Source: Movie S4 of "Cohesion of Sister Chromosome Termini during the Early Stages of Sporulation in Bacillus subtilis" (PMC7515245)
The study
The authors use time-lapse fluorescence microscopy to follow the terminus region of the chromosome in live cells that divide asymmetrically into a small prespore and a large mother cell.

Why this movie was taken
In the basic labelling strain, the fluorescent protein marking the terminus may be stripped off DNA passing through the septum. Strain CRW540 (tetOR-mCh WALP23-gfp -7°-tetR-mCh) therefore has a second TetR-mCherry gene near the replication origin, under a prespore-specific promoter. Red: TetR-mCherry, from either source, which binds a tetO array at 171° near the terminus; unbound protein may also give diffuse signal. Green: WALP23-GFP, cell membrane and septa. One overlay panel centred on a representative cell, with neighbours; microfluidic chamber at 32°C, a frame every 3 min. The legend gives 3 to 8 h after resuspension in sporulation medium, but 70 frames would cover only about 3.5 h. Scale bar stated as 1 µm.

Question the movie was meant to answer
Where is the terminus label over time, relative to the septum and the two compartments, and is any found in the prespore?

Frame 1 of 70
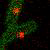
Starved *Bacillus subtilis* is preparing to split into unequal sister cells, a small prespore and a large mother cell, each of which needs a complete chromosome. From other work, the polar septum closes around the prespore's chromosome, initially trapping only about the origin-proximal third. The DNA translocase SpoIIIE then pumps in the rest, so the terminus should arrive last. SpoIIIE can also strip bound proteins from DNA, so a terminus that has crossed might lose its TetR-mCherry and go unseen. This strain tests that: its second tetR-mCherry gene, near the origin, should enter early and supply fresh repressor inside the prespore to rebind the tetO array.

For now, the cells look undivided or not yet visibly committed. WALP23-GFP gives weak, diffuse membrane signal over several touching rods, with no convincing polar septum in the central cell, though a faint one could be lost in this coarse, compressed image. TetR-mCherry is gathered into two compact foci, one in the upper neighbour and one at the lower flank of the central cell, probably marking terminus regions; which cell owns the second is uncertain where the rods meet. No compartment is filled with diffuse TetR-mCherry, so there is no sign yet of prespore-specific expression, and neither focus can be assigned to a prespore.

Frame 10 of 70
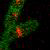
The upper neighbour appears to be separating two copies of its terminus. Its single TetR-mCherry focus first stretches along the cell, then resolves into two foci about 20 min into the movie. These end roughly a cell width apart, with a brighter patch of WALP23-GFP between them. A septum is probably forming there, since extra membrane at a division site concentrates the marker. In other work, sister termini often stay together near midcell until around division, so this may be a symmetric division. However, the cell's far end lies outside the view, so a polar septum with one terminus on the prespore side cannot be excluded.

The central cell's focus alternates between compact and elongated or double-lobed over about 27 min, without lasting separation. It may hold two closely paired termini moving locally, though noise could produce the same shapes. No clear septum divides this cell, and no compartment fills with diffuse TetR-mCherry, so prespore-specific expression is still not evident.

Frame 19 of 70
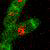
The central cell now appears to commit to sporulation by building a polar septum. WALP23-GFP stays weak at its free pole until about 42 min, then strengthens and by about 54 min forms an oblique band cutting off a small end compartment, the likely prespore. Some of the brightening is shared across the field, but the band stands out from the cell's own envelope. From other work, FtsZ, repositioned with SpoIIE's help, guides this septum around the chromosome.

The terminus label remains on the mother-cell side, roughly a cell width from the septum. Its changing, sometimes double shape fits two nearby termini, but they do not lastingly separate. This is expected if the prespore's terminus has yet to be pumped across. The prespore shows no clear TetR-mCherry, diffuse or focal; its promoter may not yet be active, or mCherry may still be maturing.

The upper neighbour's near focus stays on one side of its membrane band. The far focus has moved to the edge of the view and reappears only intermittently, always beyond the band. This fits termini partitioned by a septum, but the far one cannot be followed continuously.

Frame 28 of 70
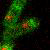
The central cell's termini now surge to the polar septum, as expected if SpoIIIE is reeling in the prespore chromosome. Until about 57 min the TetR-mCherry label lies a cell width behind the septum. By 60 min it resolves into two foci along the cell, supporting two sister termini, and both advance. The leading one overlaps the septal WALP23-GFP from about 69 to 75 min, while the trailing one stops within about half a cell width of it. Pumping may therefore drag the mother cell's terminus along while it is still close to, or joined to, its sister.

At about 78 min one focus is left, on the mother-cell side, and the cell's total focal label drops by roughly 40% within a frame or two and stays low. That fits loss of one terminus's label better than merging of the two foci. SpoIIIE may have stripped it as the DNA crossed, though stripping is not seen directly. The loss comes some 24 to 27 min after the septum was first clear. In vivo rates of 1 to 2 kb/s (PMC5858925), with both arms pumped at once (PMC7780723), predict roughly 12 to 23 min of pumping.

The prespore shows no distinct focus or convincing diffuse TetR-mCherry afterwards, so too little fresh repressor may be present to reveal an arrived terminus. In the lower neighbour, a membrane band has appeared and a TetR-mCherry focus now sits against it.

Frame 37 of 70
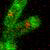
The central cell now keeps one terminus label against the mother-cell side of the polar septum while its prespore matures. Through about 108 min, the TetR-mCherry focus changes shape and shifts slightly, but never clearly crosses. Such a long stay after the other focus disappeared suggests this is the mother cell's own terminus, held near the septum by an unknown means. The focal label also stays at its reduced level, which argues against two overlapping copies, though a stalled prespore terminus remains possible.

The prespore changes from a bright septal band to a rounder compartment, more completely outlined by WALP23-GFP. Pumped-in DNA raises turgor and inflates the prespore in other work (PMC7780723), and mother-cell membrane beginning to wrap around it in engulfment could add to this, but no double membrane is resolved. The prespore still has no distinct TetR-mCherry focus, and its faint signal barely differs from that of equally bright membrane elsewhere, so prespore-made repressor remains unproven.

The upper neighbour's visible focus wanders toward its membrane-rich zone and back without lasting displacement, probably local chromosome motion. The lower neighbour's focus lies beside its own membrane band until about 102 min, then dims or leaves the view, so that cell may be passing through similar steps.

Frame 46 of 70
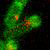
The central cell's prespore is enlarging while the remaining terminus stays on the mother-cell side of the septum. The region bright with WALP23-GFP lengthens along the cell by about 40% between 108 and 135 min and fills in evenly, with less of a distinct septal band. Inflation by the packed chromosome, engulfing membrane, or both could do this; accumulating marker and blur would add to it.

The mother-cell focus tightens, broadens and at last looks ragged, but never clearly enters the prespore. About an hour beside the septum, far longer than translocation should take, favours the mother cell's own terminus over one in transit, though a stalled copy remains possible. A spot of TetR-mCherry shows at the prespore's outer end at about 129 min but does not persist. The faint signal elsewhere inside is at most slightly above that of equally bright membrane in the neighbour, too little to show fresh repressor or a rebound terminus.

In the upper neighbour, the focus crosses to the cell's other flank by about 114 min and then drifts toward the central cell, showing a still-mobile terminus. The lower neighbour's membrane patch rounds up, and TetR-mCherry gathers within it from about 120 min. It could be a prespore that has received its terminus, but the focus earlier beside its band makes the label's origin uncertain.

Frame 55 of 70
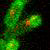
The central cell's prespore now appears to reveal its own terminus, as the second tetR-mCherry gene was designed to allow. TetR-mCherry emerges inside the prespore from about 138 min and is then present in every frame through 162 min, usually as a distinct spot. The prespore interior is two to three times stronger in this label than equally bright membrane in the upper neighbour, so this is neither flicker nor spill-over from WALP23-GFP. Fresh repressor has probably rebound the tetO array after the terminus crossed. The gap of about an hour since the leading focus vanished could reflect stripping at SpoIIIE, followed by new synthesis and mCherry maturation. Unbound repressor may add a diffuse haze but would not by itself gather into a spot. The spot starts well inside the prespore and by about 147 min lies toward one flank, so the terminus seems mobile in this small compartment.

The other terminus label stays beside the septum in the mother cell throughout, so the prespore signal is not simply that focus crossing. This strengthens its assignment to the mother cell's own chromosome.

The lower neighbour's patch is now a rounded, membrane-outlined compartment with TetR-mCherry still inside, probably a second labelled prespore. The upper neighbour's focus moves back across its cell within about 9 min, then holds roughly still.

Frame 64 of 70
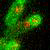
The central cell now shows a terminus label in each compartment at once, and the prespore's label moves. From about 165 to 180 min its TetR-mCherry lies along the prespore's outer flank or rim. By 183 min it returns to the interior, where it is broad at first and by 189 min a compact patch near the prespore's centre. The mother cell's own focus stays across the septum throughout. Two labels at once fit a pumped-in prespore terminus rebound by locally made repressor, and argue against the mother-cell focus having simply crossed.

The prespore label is present in most frames, so it reads as one shifting terminus better than as noise. However, it sometimes spreads through the compartment, as at 183 to 186 min, and unbound repressor probably contributes then. The rim position could come from the chromosome reorganising as it packs into the prespore, or from slight misalignment of the two markers.

WALP23-GFP finally outlines the prespore as a nearly closed ring, consistent with advancing engulfment, though no double membrane is resolved. The lower neighbour's rounded compartment also keeps its TetR-mCherry. The upper neighbour's terminus shifts across its cell by about 168 min, then only jiggles locally.

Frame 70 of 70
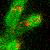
The central cell's prespore now holds its TetR-mCherry label persistently, the best evidence here that it has received its own terminus. From 189 to 204 min every frame shows a compact spot well inside the WALP23-GFP outline, nearly as strong as the mother cell's focus and standing out from the rest of the prespore. At 207 min it spreads toward the outer end, too briefly to call a lasting move. Locally made repressor has probably rebound the tetO array, with some left unbound as a rising diffuse signal; free repressor alone would not be expected to form so constant a spot.

The mother cell's focus backs away from the septum by up to about a third of a cell width around 195 to 201 min, then returns. Its terminus is therefore not rigidly fixed to the septum, or the enlarging prespore and nearby nucleoid shift it. One label in each compartment fits completed chromosome partitioning. The long gap before the prespore label appeared fits stripping during transfer and later rebinding, but stripping itself was not observed.

The upper neighbour's focus intermittently breaks into two patches across the cell, as at 192 and 204 to 207 min. They may be paired termini, but they do not separate progressively.

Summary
Starved *B. subtilis* divides near one pole and, from other work, closes the septum over a chromosome only about one-third inside the prespore. SpoIIIE then pumps in the rest, terminus last. Here the central cell began without a clear septum. Its TetR-mCherry terminus label was compact or double-lobed until WALP23-GFP marked a polar septum by about 54 min. Between about 57 and 69 min the label resolved into two foci and both surged toward the septum. The leading one overlapped it from about 69 to 75 min. At about 78 min one focus was left, on the mother-cell side, and total focal label fell by roughly 40%, as if one terminus lost its label. The remaining focus stayed near the septum, backing off briefly around 195 to 201 min.

The prespore enlarged, lengthened and became outlined by WALP23-GFP, consistent with inflation and engulfment, though no double membrane was resolved. TetR-mCherry appeared inside it from about 138 min, persisted while moving between interior and flank, and was a constant interior spot from 189 to 204 min. Prespore-made repressor had probably rebound an arrived terminus. The lower neighbour's rounded compartment gained label from about 120 min. The upper neighbour's label split at about 20 min, beside a probable septum.

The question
This movie largely answers the question for the central cell. The terminus label begins in the undivided cell, lies a cell width behind the septum when it forms (frame 19), and separates into two foci (frame 21). The leading focus is at the septum in frames 24 to 26 and gone by frame 27. The other remains in the mother cell, near the septum, to the end.

Label is found in the prespore from frame 47 onward, toward one flank in frames 50 to 61 and well inside in frames 62 to 69. It is several times above what equally bright membrane gives. In the companion movie of the strain without the second tetR gene, the prespore stays near background despite bright membrane, so the signal depends plausibly on prespore-made repressor. Some of it is probably unbound, but the compact spot favours the bound terminus. The crossing and any stripping were not seen directly.

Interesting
1. The mother cell's presumed terminus is drawn to the septum with its sister and remains nearby for over two hours. It may be tethered or confined by nucleoid packing, but its brief retreat late on argues against rigid attachment. In the companion *spoIIIE36* movie the termini stay well away from the bright septum, so arrival probably needs SpoIIIE. Tracking origin and terminus together, with and without engulfment proteins, could separate the causes of the stay.

2. The central cell's sister termini resolve along the cell within about 6 min of the first clear septum, and remain distinct for only about 15 min before one label is lost. SpoIIIE pulling may separate paired termini. I am fairly sure of the order but unsure of the cause. Many cells could be timed in wild-type, translocation-defective SpoIIIE and *dif*-recombination mutants.

3. The prespore label moves from interior to flank (frames 48 to 61) and back (frames 62 to 69). The terminus may move as the prespore chromosome reorganises, or unbound repressor may blur its position. Confidence in the movement is moderate. A second array-binding label, a strain lacking tetO, and higher-resolution imaging with a DNA stain would distinguish them.

